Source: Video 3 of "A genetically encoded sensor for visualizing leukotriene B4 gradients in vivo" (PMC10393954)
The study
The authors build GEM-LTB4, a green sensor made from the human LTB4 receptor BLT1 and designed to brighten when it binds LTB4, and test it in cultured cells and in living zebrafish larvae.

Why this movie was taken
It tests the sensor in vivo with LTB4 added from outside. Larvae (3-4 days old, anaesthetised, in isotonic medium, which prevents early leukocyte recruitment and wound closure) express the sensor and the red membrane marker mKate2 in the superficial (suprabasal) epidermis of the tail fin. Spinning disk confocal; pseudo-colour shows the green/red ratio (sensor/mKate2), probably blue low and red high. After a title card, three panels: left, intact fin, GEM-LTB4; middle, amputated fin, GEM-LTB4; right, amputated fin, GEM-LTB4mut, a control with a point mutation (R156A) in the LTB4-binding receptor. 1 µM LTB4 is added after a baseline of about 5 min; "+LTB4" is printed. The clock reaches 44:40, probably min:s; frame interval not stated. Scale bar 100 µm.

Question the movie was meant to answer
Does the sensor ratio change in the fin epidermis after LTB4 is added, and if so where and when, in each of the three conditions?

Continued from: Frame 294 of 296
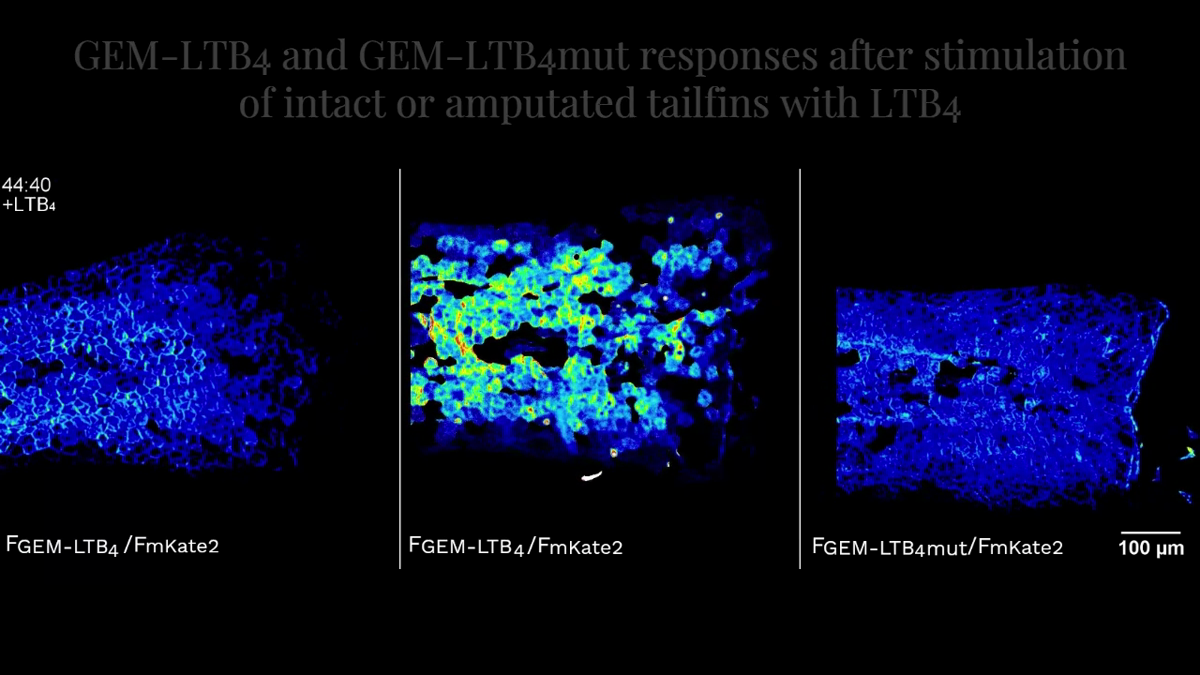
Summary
The superficial epidermis of the larval fin separates the tissue from the bath, and GEM-LTB4 in its cells reports LTB4 binding as a rise relative to mKate2. From 00:00 to 04:40 all three fins rested at low, uneven ratios with slight drift and no wave from either wound. LTB4 was present by 05:20, yet no response beyond that drift appeared until about 11 minutes. In the amputated GEM-LTB4 fin, cells beside the cut then rose, reaching half their gain at about 15 minutes; tissue 200 µm away did so at about 22 minutes, and tissue 250-500 µm away almost together at 24-27 minutes, fin margins before midline. Peaks moved from about 19-21 minutes at the wound to about 36 minutes on the body side. The fall followed the same order: by 44:40 cells beside the cut were close to rest, while the body side kept about three quarters of its gain. The intact fin showed no wave and ended slightly below its start; the wounded R156A fin drifted up slightly, then slowly down. LTB4 probably entered through the open wound, spread beneath the sheet, and was then partly removed or its sensor signal lost.

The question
Yes for the amputated GEM-LTB4 fin: its ratio rises after LTB4 addition, first near the wound and then toward the body. The sheet as a whole is highest around 32-33 minutes, but each region has its own peak, from about 19 to 36 minutes. Compare frames 125, 180, 215 and 251, with decline in frames 287 and 294. The intact fin and the amputated mutant show no comparable rise. The movie answers where and when clearly, with one fin per condition and a colour scale without printed values. It answers the cause only partly: it supports wound entry and a need for ligand binding, but lacks an amputated superficial-layer GEM-LTB4 fin without added LTB4, and the intact fin's sensor is never shown to be responsive. By its caption, the companion movie of a wounded fin without added LTB4 rises only at 1:20 on a clock started about 20 minutes after wounding, in the basal layer and in 3 of 10 larvae, which makes tissue-made LTB4 a less likely source here.

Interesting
First, the intact fin stays low although its outermost cells touch the bath. Sensor may be scarce on the apical membrane, or mucus may shield it; the border-rich ratio fits but does not prove this. Confidence is moderate. Surface labelling of the sensor, and amputating the same fin while still in LTB4, would test it.

Second, the front crosses the first 200 µm at roughly 30 µm per minute, slower than free diffusion, and then the next 250 µm or so within about three minutes, where diffusion should slow. The sensor responds within about a minute in cultured cells, so it is probably not the limit. Fluid flow in the fin folds, a second entry route or locally made LTB4 could contribute. The order is fairly certain, the mechanism is not. Tracking an inert dye alongside LTB4, and blocking LTB4 synthesis, would help.

Third, the signal falls first near the wound, from about 20 minutes, while LTB4 was not visibly washed out. The mutant's slow downward drift shows that bleaching or another general loss adds a little, but it cannot explain a fall ordered by distance within one field. Resealing, breakdown or sensor internalisation could; confidence in any one is low. A second LTB4 dose, imaging sensor location, and measuring LTB4 and its metabolites would separate them.

